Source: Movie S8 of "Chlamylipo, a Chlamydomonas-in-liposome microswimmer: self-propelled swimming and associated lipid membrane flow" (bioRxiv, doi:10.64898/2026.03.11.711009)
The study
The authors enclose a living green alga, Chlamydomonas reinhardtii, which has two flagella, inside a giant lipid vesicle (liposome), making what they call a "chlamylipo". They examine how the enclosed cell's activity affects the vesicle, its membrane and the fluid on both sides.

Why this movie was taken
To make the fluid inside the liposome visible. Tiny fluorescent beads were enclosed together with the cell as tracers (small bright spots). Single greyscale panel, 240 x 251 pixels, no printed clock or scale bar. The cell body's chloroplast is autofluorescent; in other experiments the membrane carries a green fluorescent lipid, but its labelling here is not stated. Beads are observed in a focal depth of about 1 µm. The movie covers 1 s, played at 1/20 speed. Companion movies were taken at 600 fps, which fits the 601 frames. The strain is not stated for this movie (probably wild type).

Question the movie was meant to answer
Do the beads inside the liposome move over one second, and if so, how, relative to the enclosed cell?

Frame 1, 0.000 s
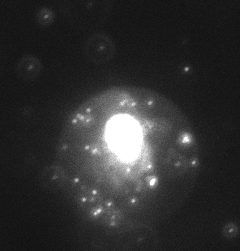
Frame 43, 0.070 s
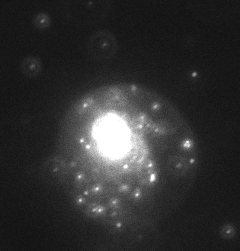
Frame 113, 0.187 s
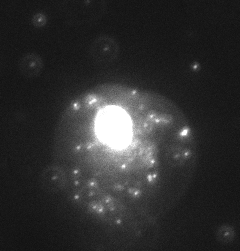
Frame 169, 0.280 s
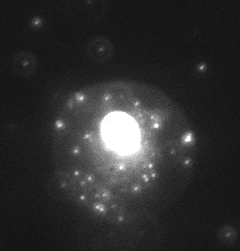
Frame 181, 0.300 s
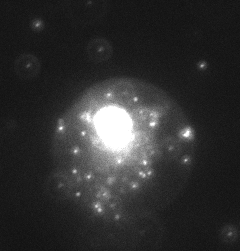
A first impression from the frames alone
A slow rhythm of about 6 Hz (period about 0.16 s), shared by beads on both sides of the membrane and near twice the cell's 0.32 s orbit rate. Seen: on the contact sheets the cluster reaches its most forward positions near 0.18, 0.34, 0.48, 0.64, 0.83 and 0.97 s. The outside bead on the same flank swings rearward and forward with similar timing: rearward near 0.06, 0.24, 0.41, 0.55, 0.70, 0.87 and 1.00 s. It also steps outward in bursts at roughly the same spacing, ending about two thirds of a cell length farther out. The mean spacing is near 0.16 s, half the 0.32 s orbit described in the summary. Inference: a cell with two flagella has a beat plane that looks the same every half turn. A body rolling about three times a second would therefore drive the flow at about six per second. The shared timing would mean that slow flow crosses the lipid membrane. The notes describe slow reversals but not this doubled frequency. Caveat: these positions were read by eye on frames about 28 ms apart, which can alias a 77-79 Hz stroke to about 0.12-0.15 s. The notes, made from denser frames, do describe multi-stroke reversals near 0.52-0.55 and 0.87 s.

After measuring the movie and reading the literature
Flow pulses twice per cell turn, across membrane
In one lipid bubble holding a swimming alga, beads inside and outside drift back and forth about six times a second, twice for each circuit of the cell, an effect the source paper already reports and explains (though it quotes about four per second).

Roll was not measured here: no eyespot or flagellum is resolved and the membrane-edge marker failed. What follows is therefore a rhythm at twice the cell's orbit, in one vesicle over six cycles.

A Chlamydomonas cell sealed in a lipid vesicle stirs the fluid at its flagellar stroke rate, and the first reader also saw a slower swing, about every 0.16 s, in a bead cluster inside one flank and a bead outside it. It is real: tracking every kept frame recovers 12 of 13 turning points within 0.02 s. Seven hand-picked beads jointly fit 6.35 Hz, while the cell circles at 3.0 Hz. Without picking beads, 8 of 10 long automatic tracks peak at 5.4-7.3 Hz in some axis, but only 5 of 10 beat a random-wander null, so it is not shown in every bead. The clock is sound, as the 600 fps excerpts S6 and S7 match this recording.

Artefacts fail. The stroke in these beads is resolved and small, so aliasing is out. Bead phases differ with place and the cell has no 6 Hz excess, unlike vibration. The fitted vesicle does bob at 6.2 Hz, yet removing its motion leaves cluster and outside bead coherent at 0.81 or more.

The likeliest cause is a two-flagellum beat plane passing each flank twice per roll. In favour: the 2:1 ratio recurs in S12 (cell 2.3 Hz, membrane and a small outside vesicle about 4.5 Hz), and stroke amplitude swells mainly at 6.2-6.8 Hz in 6 of 10 bead axes. The cell's distance from the flank carries no 6 Hz, which weakens a purely orbital origin. Against: 4 of 10 axes and the cell body do not show that swelling, its phase is inconsistent, left and right outside beads are a quarter cycle apart, and S11 was inconclusive. How motion crosses the membrane is untested.

It is not new. The preprint and its published version report slow axial migration inside and outside at about 4 Hz, relate it to rotation by a factor of two, and give this same explanation and viscous coupling. Fig. 4 plots the reversal from this very recording; Figs S3 and S4 show domains going back and forth, and S5 shows them still without a cell. What remains is a refinement: 4 Hz does not describe this movie, although Fig. 4's windows already imply 6-7.5 Hz, and the paper's plane labels disagree between Fig. 4 and the Discussion. The 3 Hz orbit, above the 1-2 Hz roll of free cells, would need a longer, marked recording.

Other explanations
1) Aliased stroke: excluded at full frame rate. About 0%. 2) Vibration or common vesicle bobbing as the main cause: about 3%. Beads differ in phase (12 to 158 deg) and the cell has no 6 Hz excess; S1 shows under 0.005 px at 4-8 Hz while an injected 0.5 px signal was recovered as 0.44 px, in another optical set-up. Against dismissing it: the fitted vesicle centre has a 6.2 Hz component and coherence 0.83 with the outside right bead, so some bobbing or fit error is present; the bead rhythm survives its subtraction. 3) Second harmonic of the off-centre cell's orbit, without the beat plane: about 8%. Tested in a check: the cell's distance to the flank (3.0 Hz) and from the vesicle centre (3.3 Hz) carry no 6 Hz component, which weakens it; a nonlinear flow response could still double the orbit. 4) Chance wander over six cycles: about 4%; half of the automatic tracks do not beat the null, but the named beads do and agree in frequency.

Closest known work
Nearest, opened in passages: PMC13333194, the published source paper: same system, slow reversal, two-per-rotation explanation and inside-outside coupling. What is left as new is only the number, 6.35 Hz in this vesicle instead of about 4 Hz, and bead phases. PMC7617974 (opened in passages): free Chlamydomonas rolls at 1-2 Hz from a non-planar beat; no vesicle or doubled flow. PMC9407364 (opened in passages): E. coli in vesicles propel them through membrane tubes; no roll-linked flow rhythm in the passages read. PMC7892747 and PMC8860840 (not opened, abstracts): theory of a squirmer inside a drop; axisymmetric or uniaxial, no rolling two-flagellum source.

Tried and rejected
Direct roll marker from membrane-edge protrusions: fits jumped between membrane and beads; envelope peaks 5.9 Hz right, 2.0 Hz top, 2.8 Hz left, so it does not confirm a 3 Hz roll. Phase of flank velocity against stroke amplitude: inconsistent between beads, so it does not settle which plane drives the rearward phase. S11 spectra: inconclusive. S12 frequencies in a check used the wrong clock and were halved; its 'outside halo' 4.65 Hz may be out-of-focus membrane light and is not counted, and its membrane spectrum also has non-4.5 Hz peaks (0.65 Hz larger, 7.6 and 8.8 Hz smaller). Automatic tracking gave only 10 long tracks; one 'outside' track lies close to the rim and may be inside. The small right bead may have been swapped in crowded frames. The cell's squared x position peaks at 5.4 Hz, which squaring alone produces, so it is no evidence.

